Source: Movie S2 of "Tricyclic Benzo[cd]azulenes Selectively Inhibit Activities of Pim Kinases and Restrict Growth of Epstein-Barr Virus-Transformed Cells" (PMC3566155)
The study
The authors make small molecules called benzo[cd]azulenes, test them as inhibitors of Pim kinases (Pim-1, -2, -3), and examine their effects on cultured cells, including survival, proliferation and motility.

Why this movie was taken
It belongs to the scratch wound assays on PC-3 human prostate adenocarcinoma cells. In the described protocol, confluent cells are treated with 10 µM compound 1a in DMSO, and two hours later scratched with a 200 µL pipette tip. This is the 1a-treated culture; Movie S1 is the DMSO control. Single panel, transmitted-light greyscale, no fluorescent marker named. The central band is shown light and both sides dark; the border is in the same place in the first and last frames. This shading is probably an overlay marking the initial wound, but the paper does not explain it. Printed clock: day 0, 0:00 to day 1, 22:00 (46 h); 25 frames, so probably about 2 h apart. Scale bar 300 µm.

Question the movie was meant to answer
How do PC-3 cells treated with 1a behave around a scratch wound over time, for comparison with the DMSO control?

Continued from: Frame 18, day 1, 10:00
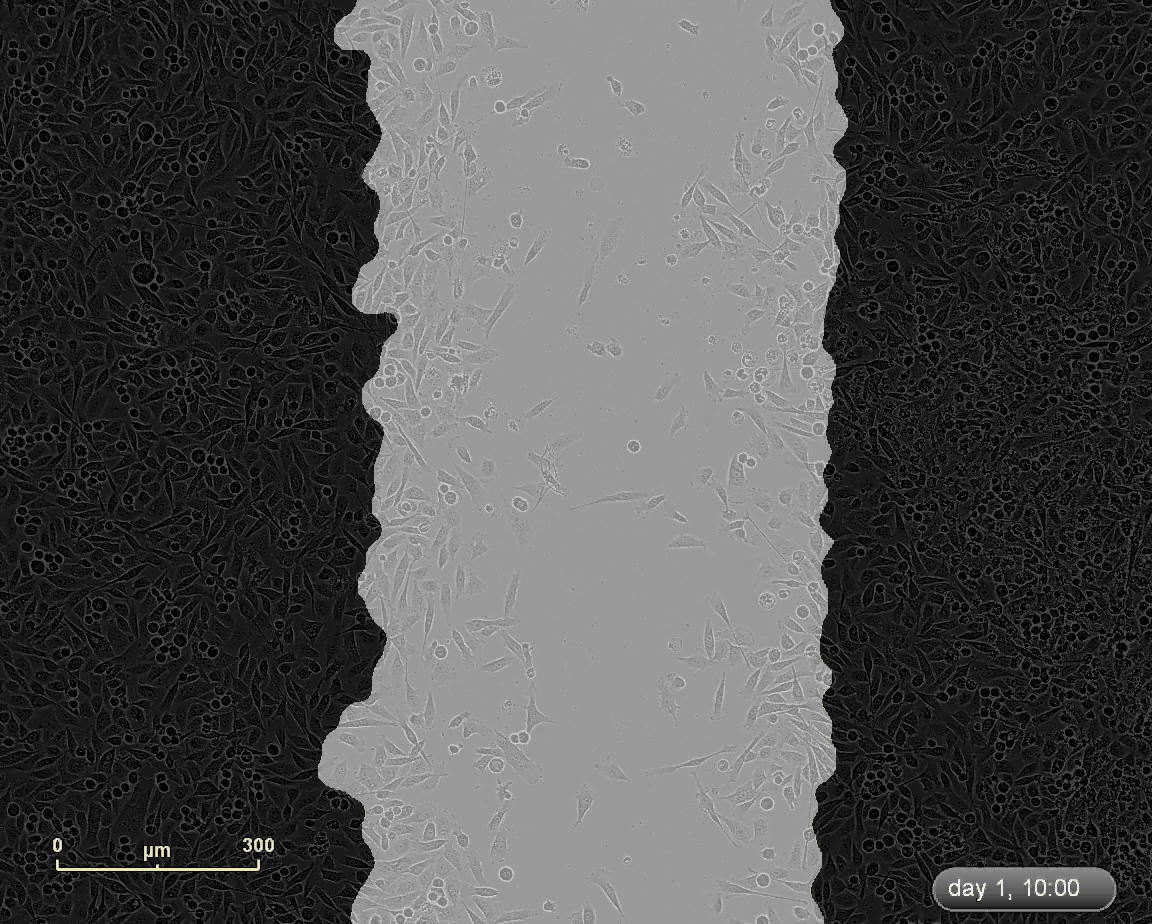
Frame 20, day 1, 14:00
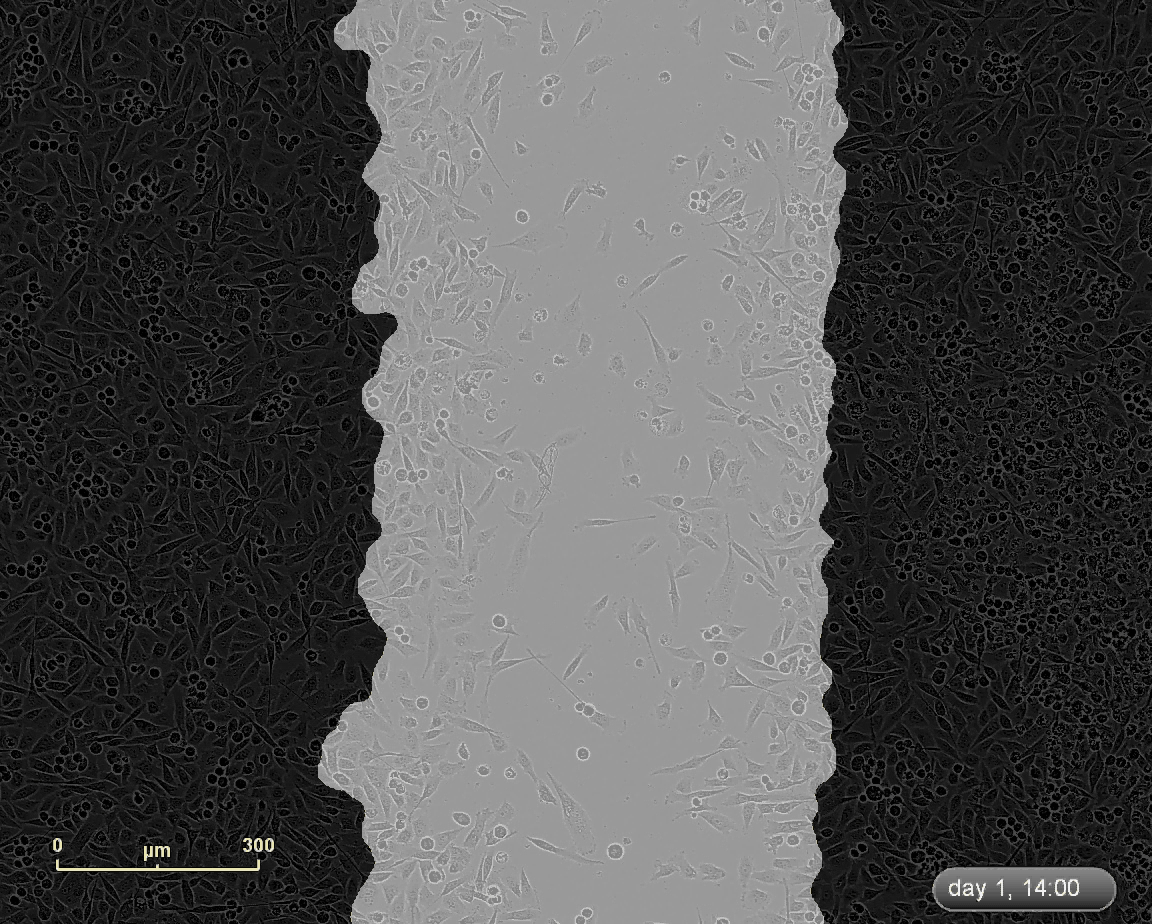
The PC-3 cells now fill the wound from its flanks and in its centre at the same time. Roughly twice as many attached cells occupy the central strip as at 10:00, mostly spindles pointing in different directions, and the cell-covered fraction of the zones 120–200 µm inside the original borders rises from about 40% to 54%. Thickening fronts and scattered individuals therefore both contribute. Migration from both sides probably supplies most of the central cells, with some division or reattachment possible.

The long spindle that crossed the midline advances its tip another 60 µm or so by 12:00, faster than its rear follows, so the cell stretches to roughly 155 µm. By 14:00 a spindle near its path has the opposite polarity, with its body toward the near margin and a thin tail toward the far one. It has either reversed or is another cell arriving from the far side; 2 h sampling cannot decide. Lower down, a broad, flat cell appears to move more than 100 µm obliquely into the gap, drawing out a long tapered rear by 14:00, so strong protrusion still persists under 1a.

Over the far sheet, granular cells remain numerous but gather more into clumps in its upper part, with well-spread cells visible between them. Loss and healthy attachment therefore coexist, still without evidence that 1a causes the loss.

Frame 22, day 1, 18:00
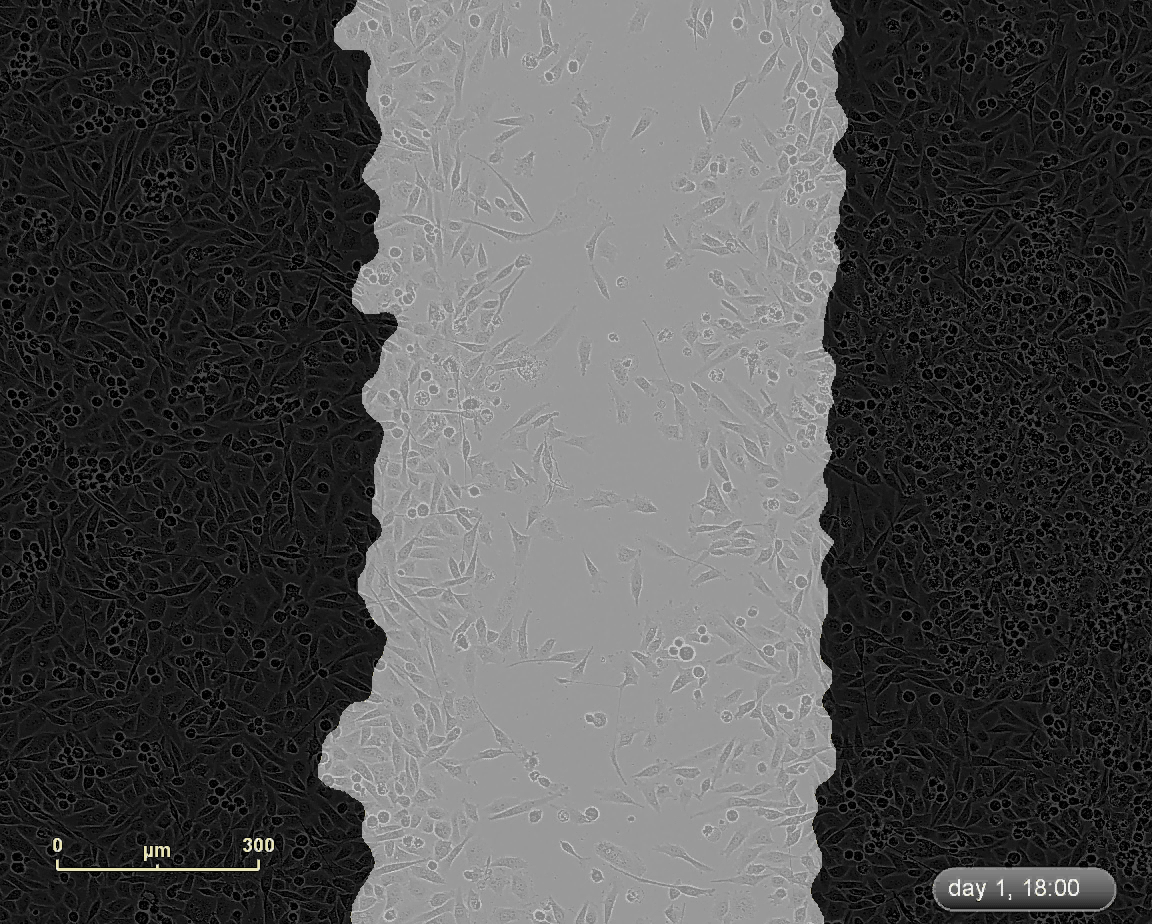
The PC-3 cells keep filling the wound, in the centre as well as on the flanks. The central strip gains roughly a third in attached cells and in covered area over these 4 h, while the bands inside both original borders become denser, with leaders roughly 240–280 µm in. The spindles still point in many directions, fitting undirected crawling by individuals under 1a, so the centre probably gains cells because more enter at random from the thickening flanks than leave, with some divisions possible.

In the lower gap, a cell with a tail of about 110 µm reorganises by 16:00 into a body between two long, thin processes, and by 18:00 similar processes remain. It is probably still gripping at old contacts while it repolarises. Beside it, a touching round pair stays almost in place throughout the 4 h without flattening. It resembles a recent division, but re-spreading is slow for healthy daughters, so arrest, poor adhesion or early death is also possible.

The granular cells over the far sheet now lie densely in its middle and lower parts, and the upper clumps have partly dispersed. The clumping was transient, probably from drifting unattached cells. Spread cells remain visible between them.

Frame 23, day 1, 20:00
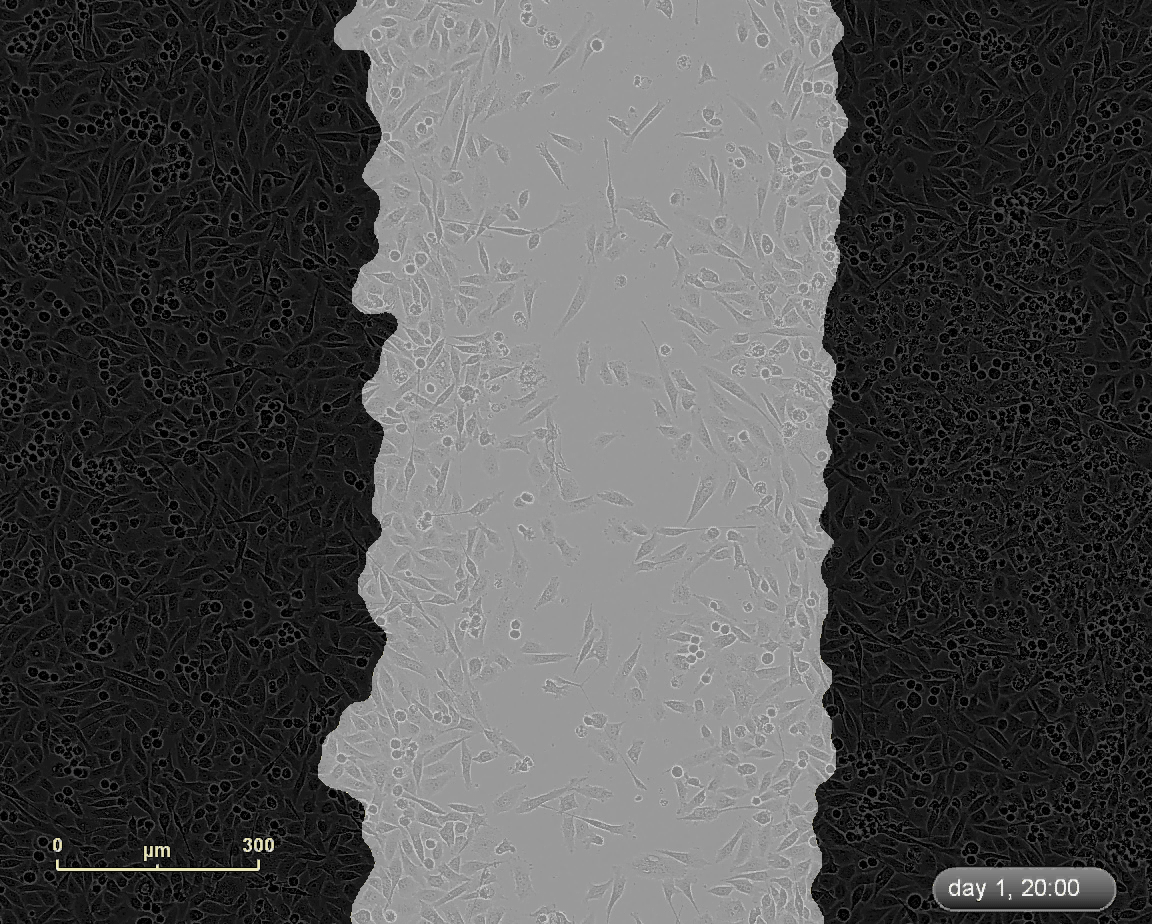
The PC-3 cells keep adding to the wound centre. The central strip holds modestly more attached cells than at 18:00, most clearly in its upper third, where spindles now occupy ground that was nearly bare. Crawling from the flanks probably supplies most of them, though some divisions are possible. One new spindle trails a thin process, making it roughly 130 µm long, which suggests that its rear adhesions release more slowly than its front advances. Other cells barely move, including an upright spindle near mid-gap, so motility under 1a remains uneven.

The touching round pair in the lower gap is still in place. One member looks larger than the other, but neither has clearly flattened, making normal post-mitotic re-spreading less likely and arrest or failing adhesion more likely. Other round pairs now lie in the gap; they could be divisions or drifted cells. Granular cells still crowd the far sheet, with spread cells visible between them, so cell loss and attachment continue to coexist.

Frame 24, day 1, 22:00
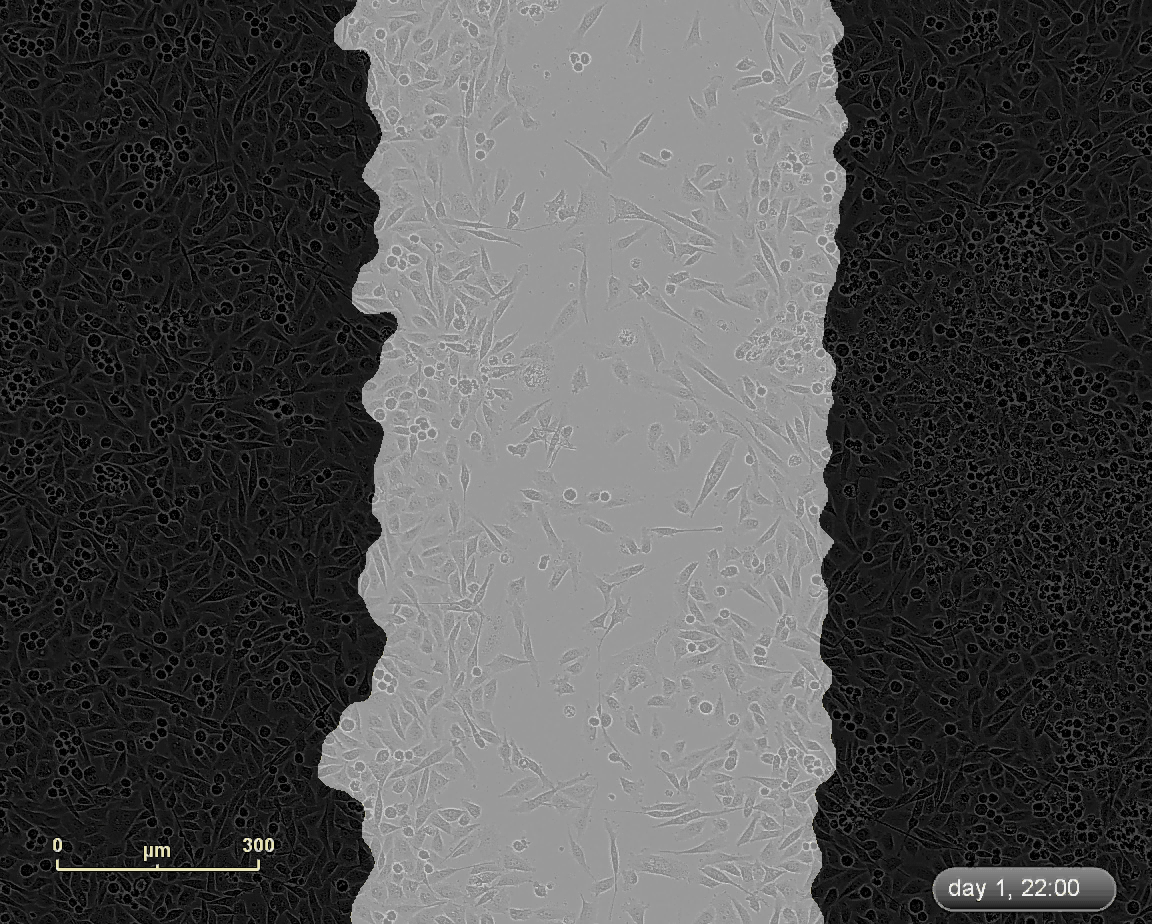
The PC-3 cells are still crawling under 1a, but after 46 h they have not restored a continuous sheet. Roughly 70% of the original wound is covered: the flanks are well populated, spindles or polygons dot the centre, and gaps remain between them, so colonisation has come largely from individuals rather than two meeting fronts. In the DMSO culture at the same clock time, cells cover nearly the whole wound.

A large spindle ahead of the far margin lengthens from roughly 100 to 135 µm as its front extends obliquely. A long-tailed cell near mid-gap shortens from roughly 155 to 115 µm, mostly from its tail end, which suggests that its rear adhesions have released and the tail has retracted. The upright mid-gap spindle shifts only about 20 µm.

The persistent round pair is still within about 10 µm of its place, its two members slightly apart and lying beside elongated cells. It has stayed round for some 8 h, so arrest, poor adhesion or early death remains likelier than normal re-spreading. Granular cells clear from part of the far margin, exposing well-spread cells, but crowd farther back, again fitting drift.

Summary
PC-3 cells colonise the wound mainly by individual crawling: actin probably pushes the front outward, integrin adhesions grip, and the rear is pulled in. At 0:00 the nearly 700 µm gap holds only scattered loose cells, and many cells behind its margins are round. By 6:00 most have flattened and some have entered the gap. Leaders reach about 90–110 µm beyond the original borders at 12:00, 130–150 µm at 18:00, 190–230 µm at day 1, 4:00 and 240–280 µm by day 1, 18:00, averaging roughly 6 µm/h. Single cells reach about 30 µm/h, but many pause or move along the wound. From day 1, 10:00, the flanks thicken while scattered spindles steadily occupy the centre. Granular, probably dying cells appear in numbers at day 0, 22:00 and then drift. At day 1, 22:00 about 70% of the wound is covered, and no continuous sheet has formed. Division probably contributes cells, although its share is unknown.

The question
Under 1a, PC-3 cells spread, polarise, crawl and survive in large numbers for 46 h, so 1a does not abolish motility. Set beside the DMSO culture (Movie S1), they close the wound far more slowly. From gaps of similar width, cells cover half the wound at about 19 h in DMSO and 34 h in 1a, and about 98% against 69% at 46 h. The cells round at 0:00 are round in DMSO too, so that rounding is not a drug effect. The slowing fits other work in which a different Pim inhibitor, DHPCC-9, slowed PC-3 wound closure without lowering viability (PMC2978147). Three limits remain. This is one field per condition. The 1a sheets start sparser, about 65% covered against about 77%. Closure also mixes crawling with growth: in a comparable untreated PC-3 assay the doubling time was about 14 h (PMC4506581). The movies therefore do not show which process 1a slows, and nothing here reports Pim activity.

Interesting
1. Crawling speed and net advance are poorly coupled under 1a. Individual cells cover more than 100 µm in 4 h, one along the wound and one across it, while the fronts gain about 6 µm/h. The closure deficit may therefore come from weaker guidance, fewer motile cells or less growth as well as slower crawling. I am fairly confident of the behaviour, but not of its cause. Track nuclei at 5–10 min intervals in 1a, DMSO and Pim-depleted cells plated at matched density, comparing speed, persistence and division.

2. Granular round cells appear suddenly at day 0, 22:00, some with a collapsed core in a pale swollen envelope, then crowd the far sheet. The DMSO movie shows clumps of round cells but no such flood. The near sheet in the same 1a field is also largely spared, so drift and pooling of cells shed elsewhere is likely, and one culture cannot tie the death to 1a. Annexin V and a membrane-impermeant dye, with and without 1a, would test this.

3. Some cells trail or stretch between long, thin processes, and one long-tailed cell shortens between day 1, 20:00 and 22:00. Slow rear-adhesion release is plausible, but long tails also occur in DMSO and 2 h sampling blurs cell identity, so a link to 1a is unproven. Image labelled paxillin and measure tail lifetimes in both conditions.

